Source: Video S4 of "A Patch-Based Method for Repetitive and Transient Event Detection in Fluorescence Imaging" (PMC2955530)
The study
The authors develop software that compares small image patches between successive frames to detect fluorescent spots that suddenly appear or vanish, as distinct from spots that move sideways. They test it on M10 melanoma cells stably expressing Langerin-YFP, a transmembrane receptor that is endocytosed and recycled, under several perturbations.

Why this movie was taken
It is an example for one cell treated with cytochalasin D, a drug that affects actin polymerization (100 nM, 1 h before imaging and kept on). Wide-field, 100x objective; each frame is a maximum projection of 4 planes, 200 ms exposure, one stack per second for about 2 min. Grey is Langerin-YFP; blue is the automatic cell outline. Green marks detected appearances, red detected disappearances. In these frames the image is at left; at right are settings, a frame counter with event counts, a graph of mean intensity inside (orange) and outside (grey) the cell, and a histogram of patch distances with its fitted curve. No scale bar.

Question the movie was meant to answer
How do Langerin-YFP spots behave over time in a cytochalasin D treated cell, and where and when does the software mark events?

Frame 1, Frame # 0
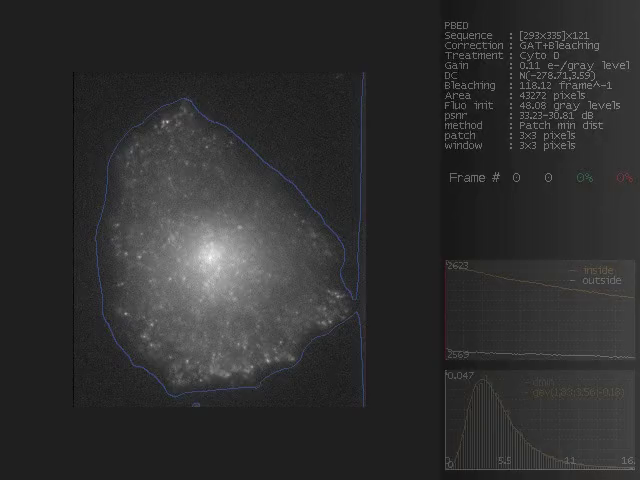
This M10 melanoma cell is cycling Langerin, a transmembrane lectin, between its surface and its endosomes. In other work, Langerin is thought to enter mainly through clathrin-coated pits, although a caveolar route has been reported in Langerhans cells (PMC4301922). It then passes through sorting endosomes and gathers in a pericentriolar recycling compartment, where a myosin Vb/Rab11A/Rab11-FIP2 platform controls both the sorting of carriers and their later tethering and fusion at the plasma membrane (PMC3618057). Microtubules provide the long tracks, and cortical actin is the layer on which myosin V can hold carriers. Cytochalasin D caps growing filament ends, so the experiment asks how vesicle appearance and disappearance look when actin is perturbed.

After an hour in the drug, the receptor pool is still centred: Langerin-YFP is densest in one central mass, probably the recycling compartment, though the thicker cell centre adds out-of-focus light. Discrete spots, likely endosomes, carriers or membrane clusters, are scattered through the cytoplasm and crowd along the lower margin and the side protrusion. Untreated cells in the same study also show a central pool and spots crowded at some margins, whereas a nocodazole-treated one has no comparable central mass. The pool therefore probably depends more on microtubules than on the actin this low dose removes.

One still cannot distinguish docked from moving spots or incoming from outgoing ones. The zero event count simply means there is no preceding frame to compare, not that traffic has stopped.

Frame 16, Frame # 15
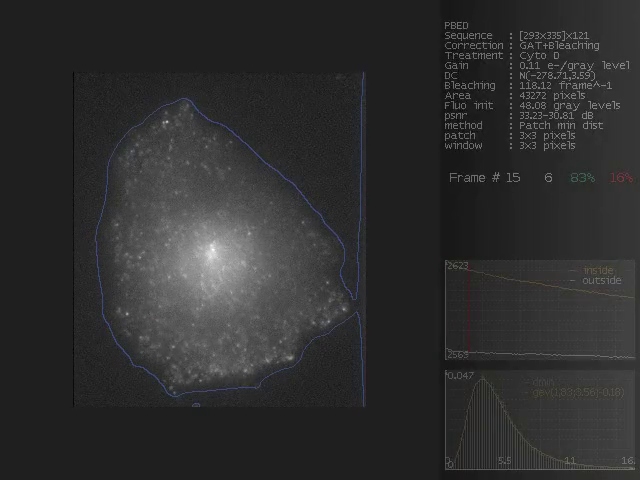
Langerin traffic continues in the drug, and its abrupt events concentrate in the side protrusion. The software counts five appearances and one disappearance in these 15 s, and four of the five appearances (frames 4, 7, 9 and 10) are marked there; the fifth lies near the lower margin.

The arrivals have different fates. At the protrusion tip a bright spot emerges within about a second of the mark at frame 9 and is still in place at frame 15, as a carrier stopped at the cortex or receptor caught in a membrane cluster would be. The appearance marked at frame 10 shows for only about a second. The marks at frames 4 and 7 fall on or beside a bright elongated structure that was present from the start, so they probably record its movement or change of shape. That structure then vanishes between frames 8 and 9 without being counted, which leaves the protrusion sparser and shows that the test misses some losses. The counted disappearance, in the lower-left cytoplasm, is clear: a spot held in place since frame 0 is gone one second after the mark at frame 13.

The fluorescent tag sits on the luminal side and is pH-sensitive, so fusion could brighten a carrier suddenly; entry into focus or a fast jump would look similar. The central pool persists while its bright core changes shape, probably as recycling membranes shift.

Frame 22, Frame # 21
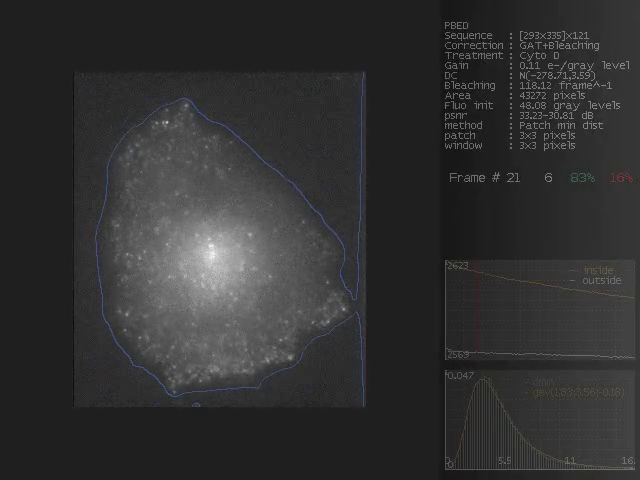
Langerin traffic passes through a quiet stretch, with carriers shifting locally but none appearing or vanishing abruptly enough to be counted. The tally stays at six in every frame. At the earlier pace, only two or three events would be expected in 6 s, so this gap could easily be chance and does not show that cytochalasin D has stopped delivery or uptake. Slow steps, such as gradual loading of a coated pit, could also escape a test that compares successive frames.

The spot that arrived at the protrusion tip around frame 9 has now held its place for about 12 s, which favours a tethered carrier or stable membrane cluster over a passing vesicle. The bright elongated structure that vanished from the upper side of the protrusion has not come back, although weaker spots remain around its site, so that loss was lasting rather than a brief change of focus. Other peripheral spots persist along the lower margin and near the upper tip.

The central core goes from compact to a short, beaded column, probably recycling membranes shifting or overlapping in projection. The surrounding pool stays put, with no sign of dispersal.

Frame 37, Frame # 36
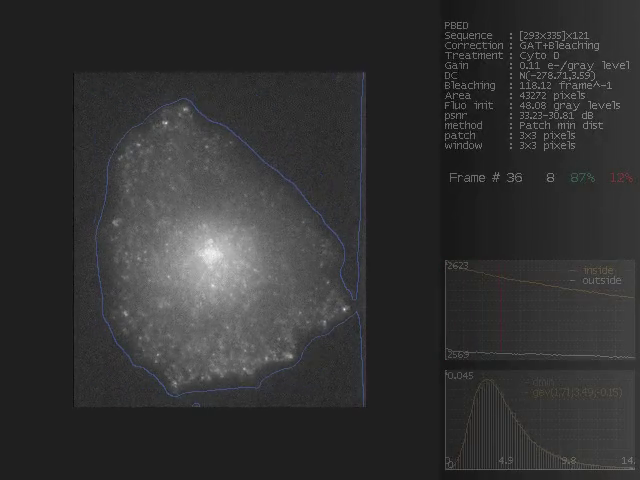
Langerin traffic continues at a low pace: the cell gains two more counted appearances, at frames 23 and 32, with no new disappearance. The tally is now seven to one. Only two events in 21 s, after six in the first 15 s, suggests a slowdown, but with eight events chance remains plausible.

Neither mark is a clear new arrival. The one at frame 23 lies at the upper end of the bright core, where recycling membranes are rearranging anyway, and leaves no separate bright spot. The one at frame 32 falls on the left-margin spot that has been in place since the start; this spot lengthens and turns over the next seconds, so a second vesicle probably came alongside it or a neighbour shifted.

The excess of appearances has not produced a build-up of spots at the periphery. Some marks record rearrangement, and some losses go uncounted, so a net gain at the surface cannot be inferred. The spot that arrived at the protrusion tip around frame 9 is still held, while weaker neighbours in the protrusion rearrange. The central core changes repeatedly from the beaded column through compact forms to a broader, irregular cluster, fitting recycling membranes that keep moving within a stably positioned compartment. Overlap in projection could contribute.

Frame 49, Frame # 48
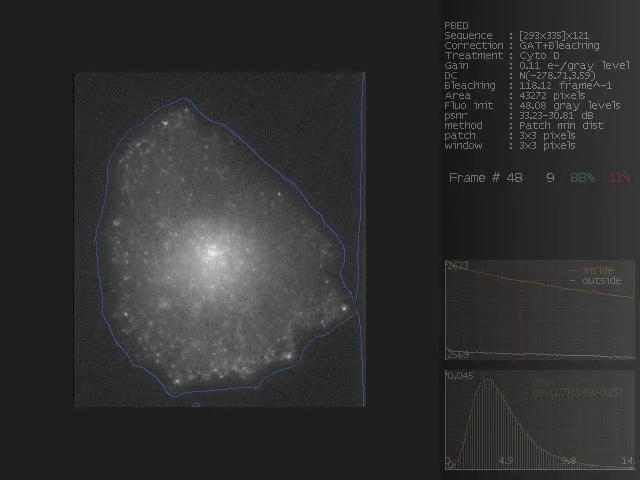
Langerin traffic adds one abrupt appearance and no disappearance in these 12 s, taking the tally to eight against one. The count rises between frames 44 and 46, when a discrete spot brightens near the sparse upper-right edge, so that spot is the likely event. A faint spot was already at about that place a few seconds earlier, and the bright one still holds at frame 48. This fits a carrier moving up into focus and tethering near the cortex, or receptor concentrating in a membrane cluster. Rapid fusion with receptor spreading away is less likely, because no diffuse halo follows.

Only three events in 33 s, after six in the first 15 s, strengthens the hint of slowing, but counts remain small, and bleaching could hide weak events.

The central core tightens from an irregular cluster to a more compact focus while its surrounding pool persists, as in earlier fluctuations. Spots at the protrusion tip and left margin stay anchored, so the drug-treated cell still retains peripheral Langerin structures in place.

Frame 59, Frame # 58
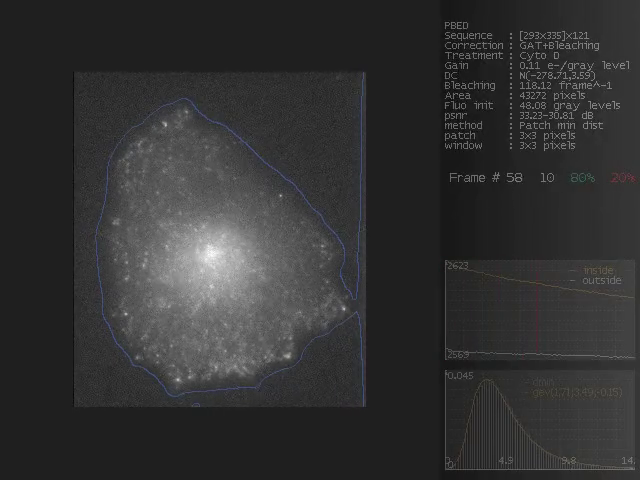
The cell's recycling pool now produces the only abrupt event of these 10 s, a disappearance, so the tally becomes eight appearances and two disappearances. The mark falls inside the bright central core at frame 56. The core had loosened into a broader, irregular cluster by frames 52-56, yet it is still bright at frame 58, so a small bright element was lost rather than the compartment emptying. Probably a vesicle or tubule moved out of focus, merged with its neighbours or left faster than the 3x3-pixel search could follow. Fusion at the overlying plasma membrane cannot be excluded, because the projection superimposes it on this dense pool.

The spot that brightened near the upper-right edge still holds its place more than 10 s later, which strengthens the tethered-carrier or stable-cluster reading over rapid fusion. Spots at the protrusion tip and left margin also persist, while small ones along the right edge rearrange. With one event here, the low rate continues, but it cannot be attributed to cytochalasin D.

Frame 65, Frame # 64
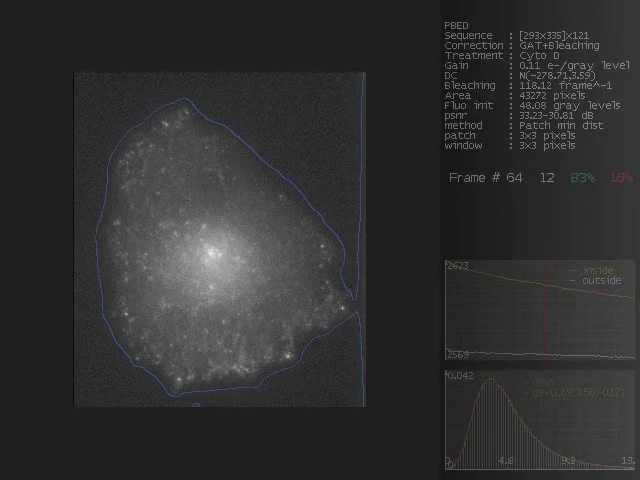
The cell's central Langerin pool is again the site of abrupt change. Two appearances are marked together at frame 62, one just beside the bright core and one at the pool's outer edge, taking the tally to ten appearances and two disappearances. Vesicles or tubules there probably moved into focus or separated from neighbouring membranes. Delivery to the overlying plasma membrane remains possible, but the mark beside the core leaves no conspicuous lasting spot by frame 64. Two events in 6 s is close to the opening pace, which weakens the earlier hint of slowing.

The Langerin spot near the upper-right edge dims over these seconds without a counted disappearance. It was therefore held only for a while; its receptor may be dispersing, or the carrier may be drifting out of focus. This supports gradual loss that the test misses. The spots at the protrusion tip and left margin persist, and the compact core stays in place, so overall organisation is unchanged.

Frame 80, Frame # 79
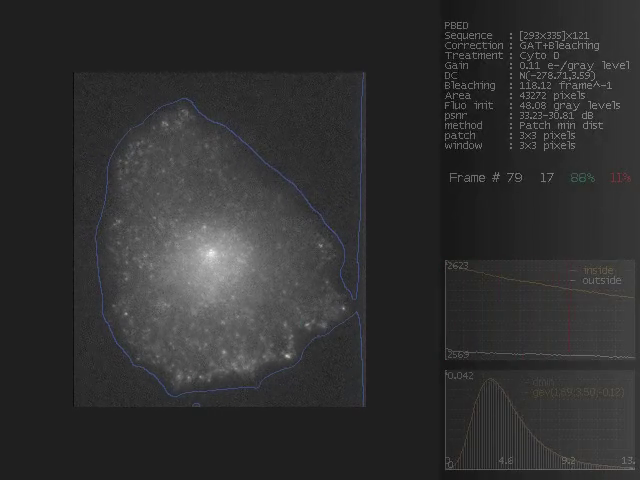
The cell returns to a brisker pace of abrupt arrivals: five new appearances and no disappearances in 15 s bring the tally to fifteen against two. They come singly at frames 67, 71, 73, 75 and 78, close to the opening pace of six in 15 s, so traffic was not in steady decline. The slow stretch between frames 15 and 58 is nevertheless long to put down to chance alone; a change in cell activity or in detection sensitivity could underlie it.

Two peripheral arrivals leave spots. The one at frame 73, on the lower edge of the protrusion, shows a spot a second later that grows brighter by frames 77-79, and the one at frame 78, at the lower margin, already has a spot at frame 79. Carriers probably reached the cortex or rose into focus there. The marks at frames 67 and 75 lie beside and inside the central core, and the one at frame 71 in the lower-left periphery; none of these leaves a lasting separate spot.

Meanwhile the spot near the upper-right edge fades until it no longer stands out, about 30 s after its abrupt brightening, without a counted disappearance. Sudden arrival with gradual loss would help explain the lopsided tally without net accumulation; whether cytochalasin D contributes is unknown. The central core loosens around frames 70-73 and tightens again, while its pool stays in place.

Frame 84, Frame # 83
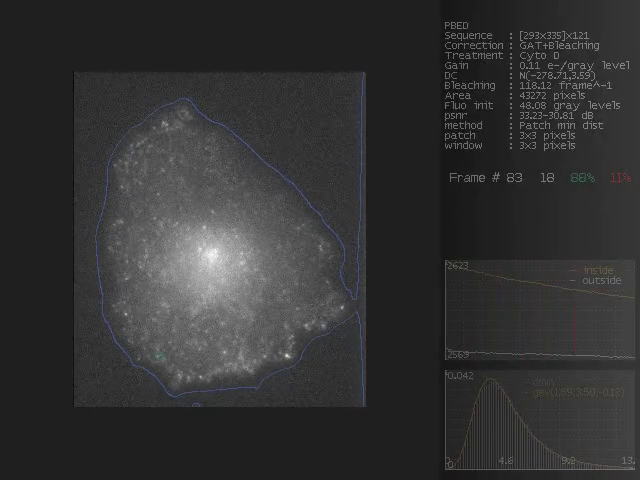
Langerin traffic adds one abrupt appearance in these 4 s, counted at frame 83, in the peripheral cytoplasm just inside the lower-left margin. This takes the tally to sixteen appearances against two disappearances, close to the recent pace of about one every three seconds. A carrier probably reached the thin cell edge, or rose into focus there, among small spots that were already scattered around. The mark covers the site, so whether the receptor stays as a spot or spreads into the membrane cannot yet be judged.

Langerin spots along the lower edge of the protrusion remain bright about 9 s after the appearance marked there, which supports retention near the cortex rather than fusion with rapid dispersal. Cytochalasin D at this dose has therefore not abolished peripheral anchoring.

The central core loosens from a compact point into a broader patch without any event being counted there, as recycling membranes shifting within a stable pool would do.

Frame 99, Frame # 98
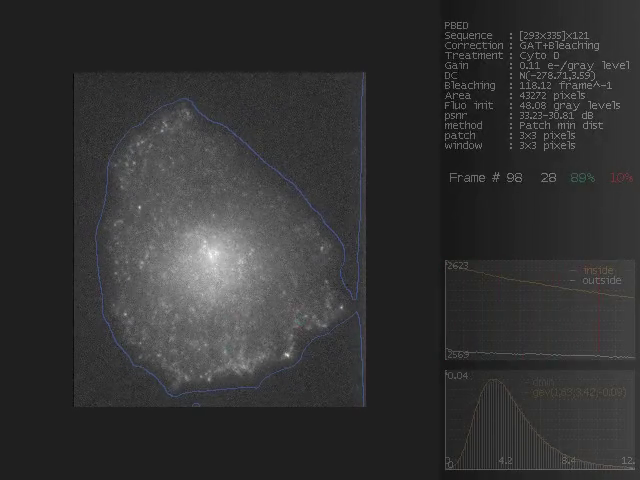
The cell enters its busiest stretch of abrupt Langerin traffic so far: nine new appearances and one disappearance in 15 s bring the tally to twenty-five against three, about 1.7 times the opening pace. Six of these counts, all appearances, come in frames 93-96. They are marked at the lower-left periphery, below the central pool, at the lower margin, the protrusion base, the central pool and inside the upper-left margin, so no single delivery hotspot explains them. Carriers may have arrived or risen into focus in a loose burst, though chance or a shifting detection threshold could contribute.

The arrivals differ sharply in fate. At the upper tip, a spot emerges just after the mark at frame 90 and is held at frame 98, 8 s later; one near the lower margin, marked at frame 86, is also still there. A sharp, bright spot now fills the upper-left site marked at frame 96, though 2 s is short. Most of the other marks leave little or no lasting spot, and the one at frame 83 left only a slightly brighter patch beside older spots. The disappearance, below the central pool at frame 84, is only a dimming: a weaker spot stays there for several seconds.

Release is visible as well: the bright spot that arrived on the protrusion's lower edge at frame 73 fades by about frame 90 without being counted as lost, while its neighbour and the tip spot stay. The core narrows into a slender, irregular focus while its pool holds. Nothing in the movie itself links the burst to cytochalasin D.

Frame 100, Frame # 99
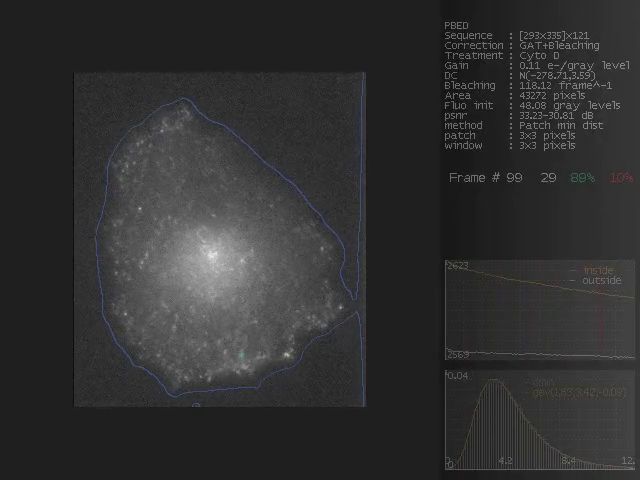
The cell adds one abrupt Langerin appearance in this second, just inside the lower margin, taking the tally to twenty-six appearances against three disappearances. The mark sits at the inner edge of the crowded peripheral spots, where no comparably bright spot stood out at frame 98. A carrier probably moved into focus or stopped near the cortex. Delivery of receptor to the membrane is also possible, and only later frames can show whether the signal stays as a spot or spreads. One more count is in keeping with the recent busy stretch but cannot show that it is continuing.

The sharp spot inside the upper-left margin is still in place about 3 s after the appearance marked there, which slightly strengthens the view that a carrier was retained. Spots at the protrusion's tip and lower edge also stay anchored. The central core looks slightly less slender, within its usual second-to-second variation, so the recycling pool shows no real change.

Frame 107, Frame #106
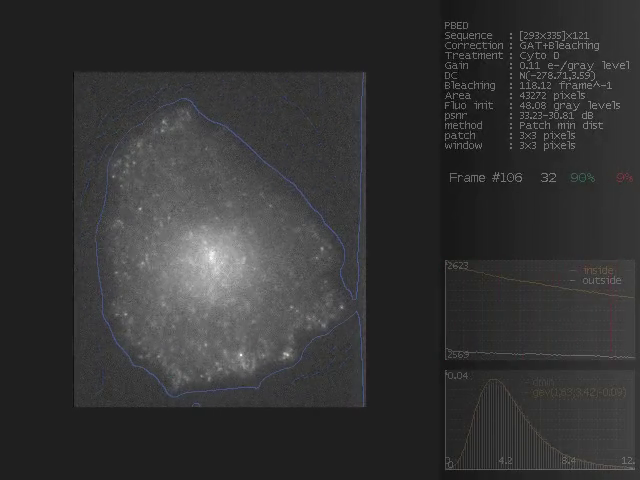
The cell retains the Langerin structure that appeared at frame 99: a sharp, bright spot now occupies that site inside the lower margin and has held still for about 7 s. This favours a carrier that stopped near the cortex, or receptor caught in a membrane cluster, over rapid fusion with receptor spreading away. The spot inside the upper-left margin has likewise lasted about 10 s since frame 96.

Three more appearances and no disappearance bring the tally to twenty-nine against three. They occur at the upper-left edge, inward of the protrusion's base and at the lower-left margin, so arrivals remain dispersed. A spot persists at the upper-left edge, but the fate of the other two is unclear. The pace eases from the busiest stretch, though counts remain small.

The core lengthens into a short streak within its stable pool, probably as recycling membranes shift. Peripheral retention therefore still operates in cytochalasin D, which does not show that it is normal.

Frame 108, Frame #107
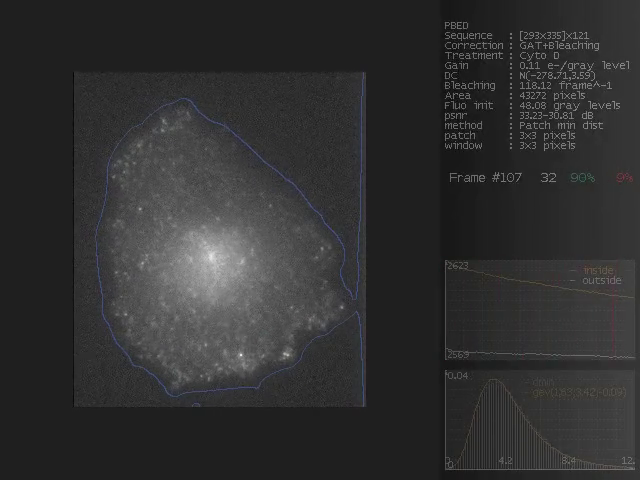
The cell shows no abrupt Langerin arrival or loss in this second: the tally stays at twenty-nine appearances against three disappearances. Even at the recent pace, most single seconds would be empty, so this says nothing about slowing or cytochalasin D.

The receptor structures that arrived earlier remain held. The sharp spot inside the lower margin has now kept its place for about 8 s and the one inside the upper-left margin for about 11 s, as do the older spots along the protrusion's lower edge and at its tip. This adds slightly to the case for tethered carriers or stable membrane clusters, although the two cannot be told apart here.

The core draws in from a short streak to a more compact focus, while small bright elements beside it stay almost in place. Recycling membranes probably shifted or overlapped differently in projection, within the core's usual second-to-second variation, and the pool itself is unchanged.

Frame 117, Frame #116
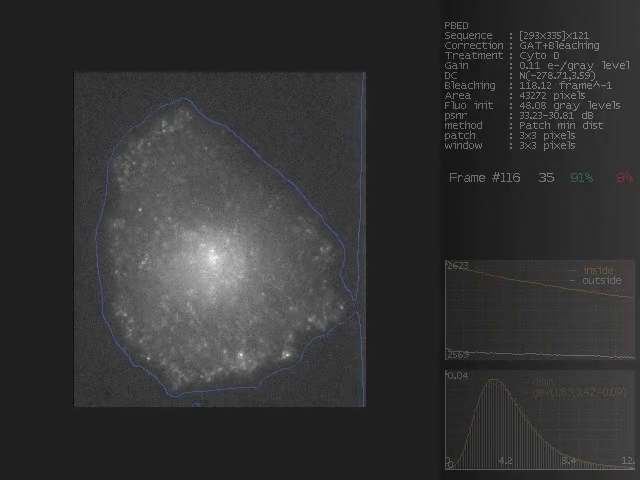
The recycling pool and the cortex both show abrupt Langerin events: three appearances and no disappearance in 9 s bring the tally to thirty-two against three. One every three seconds is close to the average over the whole movie, so the busy stretch around frames 83-98 may have been a fluctuation.

The first, at frame 108, lies just outside the central pool toward the upper tip. Its spot shows for only about a second, and a similar spot sat just beside the site over the preceding seconds, so a carrier probably jumped sideways too fast for the search window. The second, at frame 110, is at the lower-left margin, where a sharp spot appears within a second and is held 6 s later, which favours retention over receptor spreading away. The third falls inside the core at frame 114, and the core is compact and bright at frame 116. Recycling membranes there probably clustered or rose into focus, although delivery to the overlying surface cannot be excluded.

A held structure also lets go: the spot that arrived at the upper-left edge at frame 101 keeps its place for about 13 s, then shifts inward between frames 114 and 116 at nearly its former brightness. If it is the same object, it was probably an intact carrier that was tethered and then released. The structures that appeared at frames 99 and 96 remain in place after about 17 and 20 s, so peripheral holding persists in cytochalasin D, perhaps through residual actin or actin-independent tethers.

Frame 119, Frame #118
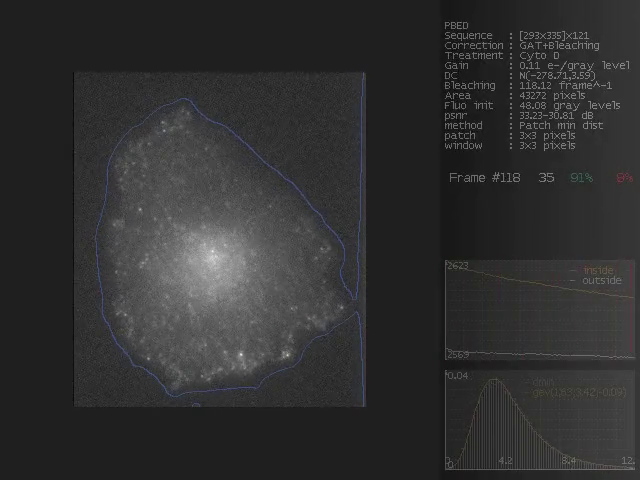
The cell registers no abrupt Langerin arrival or loss in these 2 s, so the tally stays at thirty-two appearances against three disappearances. At roughly one event every three seconds, such a gap is expected by chance.

The bright recycling core that followed the appearance at frame 114 shrinks to a small point as the bright elements just beneath it fade, without a counted disappearance. Membranes there probably shifted, separated or left focus. The whole image also looks slightly dimmer, so the change in core shape is more trustworthy than the drop in brightness, and the surrounding pool remains in place.

At the periphery, the structures that appeared at frames 96, 99 and 110 still hold position after about 22, 19 and 8 s. Some arrivals in this cytochalasin D treated cell are therefore retained for many seconds, as tethered carriers or stable membrane clusters would be, while the central membranes rearrange within seconds. Whether the drug alters either behaviour cannot be judged without an untreated cell.

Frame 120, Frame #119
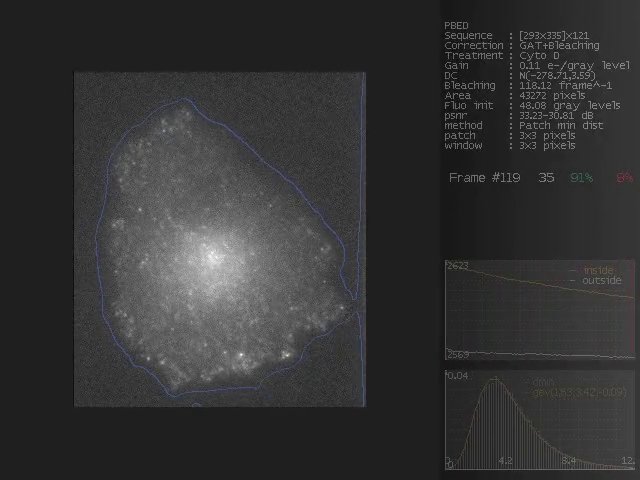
The cell shows no abrupt Langerin arrival or loss in this second, and the tally stays at thirty-two appearances against three disappearances, as most single seconds would at this pace.

The recycling core opens from a small point into a broader, irregular cluster of bright elements, including just beneath the point, where signal had seemed to fade. The loss of bright elements reported at frame 118 was therefore not lasting. Their return within a second suggests membranes shifting in and out of focus or overlapping, rather than receptor leaving the compartment. The whole image also brightens while the cell's measured mean intensity keeps declining smoothly, so the brighter pool is probably a display effect rather than new receptor.

At the cortex, the structures that appeared at frames 99 and 110 still hold after about 20 and 9 s, and the spot that arrived at the protrusion tip around frame 9 is still there some 110 s later. The spots along the protrusion's lower edge, by contrast, have faded to little above their surroundings. Retention in cytochalasin D therefore lasts from seconds to at least the length of the movie, depending on the structure.

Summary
In other work, Langerin is endocytosed, passes through endosomes to a pericentriolar recycling compartment and returns to the surface under a myosin Vb/Rab11A/Rab11-FIP2 platform (PMC3618057). This M10 cell kept a dense central Langerin-YFP pool, probably that compartment, in place throughout, while its bright core changed shape within seconds. Some peripheral structures held still as others rearranged, faded or left.

Abrupt events totalled 35 by frame 119: 32 appearances and three disappearances. Six came in the first 15 s, four of them appearances in the side protrusion, and only four over frames 15-58. The remaining 25 followed, ten of them between frames 83 and 98. About ten appearances, all peripheral, left a spot clearly brighter than before for several seconds. The one at the protrusion tip (frame 9) was held for about 110 s, to the end; those at frames 90, 96, 99 and 110 were also still there. Others let go: the spot marked at frame 45 faded over about 30 s, that of frame 73 over about 15 s, and that of frame 101 moved inward after 13 s. The cell stayed spread, and its mean intensity fell smoothly, probably mainly through bleaching.

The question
Partly. The movie shows how Langerin spots behave: some stay anchored, others shift locally, and a few appear abruptly. Marks fall at the periphery (frames 9, 45, 83, 90, 99, 110) and in or beside the central pool (23, 56, 62, 67, 75, 114), without one hotspot for the whole movie. Some marks are not true arrivals or losses: frame 32 falls on a spot present from the start, and the spot at frame 84 only dims. Events were rarer over frames 15-58 than chance readily explains, but drifting detection sensitivity could be the cause.

A mark does not distinguish fusion, arrival at the cortex, entry into focus or a fast jump. The study's two untreated cells gave 110 and 51 events in as many frames and its nocodazole cell 34, so this cell's 35, in a smaller area, lies within the untreated range. With one treated cell and no actin label, what cytochalasin D changed remains open.

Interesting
First, 91% of counted events are appearances, against 73% and 68% in the untreated cells and 82% in nocodazole. An excess is therefore usual for the method or the receptor, and only its size may be special here; with three disappearances and one cell, that is weak evidence. A bright protrusion structure vanished at frames 8-9 uncounted, and several arrivals faded slowly, so losses are under-counted. The luminal YFP is also pH-sensitive (PMC5525284), so fusion could brighten suddenly and then fade. Running the detector on the time-reversed movie, and TIRF of pH-sensitive Langerin, would separate biology from bias.

Second, about ten of 23 appearances outside the central pool left lasting spots, but none of nine in or beside it did. The cortex may tether carriers that merely pass through the centre, although the bright pool also hides weak spots. In TIRF, many Langerin fusions release receptor slowly, over about a second (PMC5525284), so holding for 10 s or more points to tethering or clustering. The inward departure of the frame 101 spot suggests an intact carrier. Labelling Rab11A, myosin Vb and clathrin, with a cytochalasin dose series, would test it.

Third, the straight upper-right edge stays several times poorer in spots than the lower and left margins. Untreated cells also crowd spots at some margins and leave others sparse, so this is probably ordinary cell polarity rather than a drug effect, though edge height may contribute. Labelled microtubules and adhesions, plus 3D imaging across many cells, would test it.

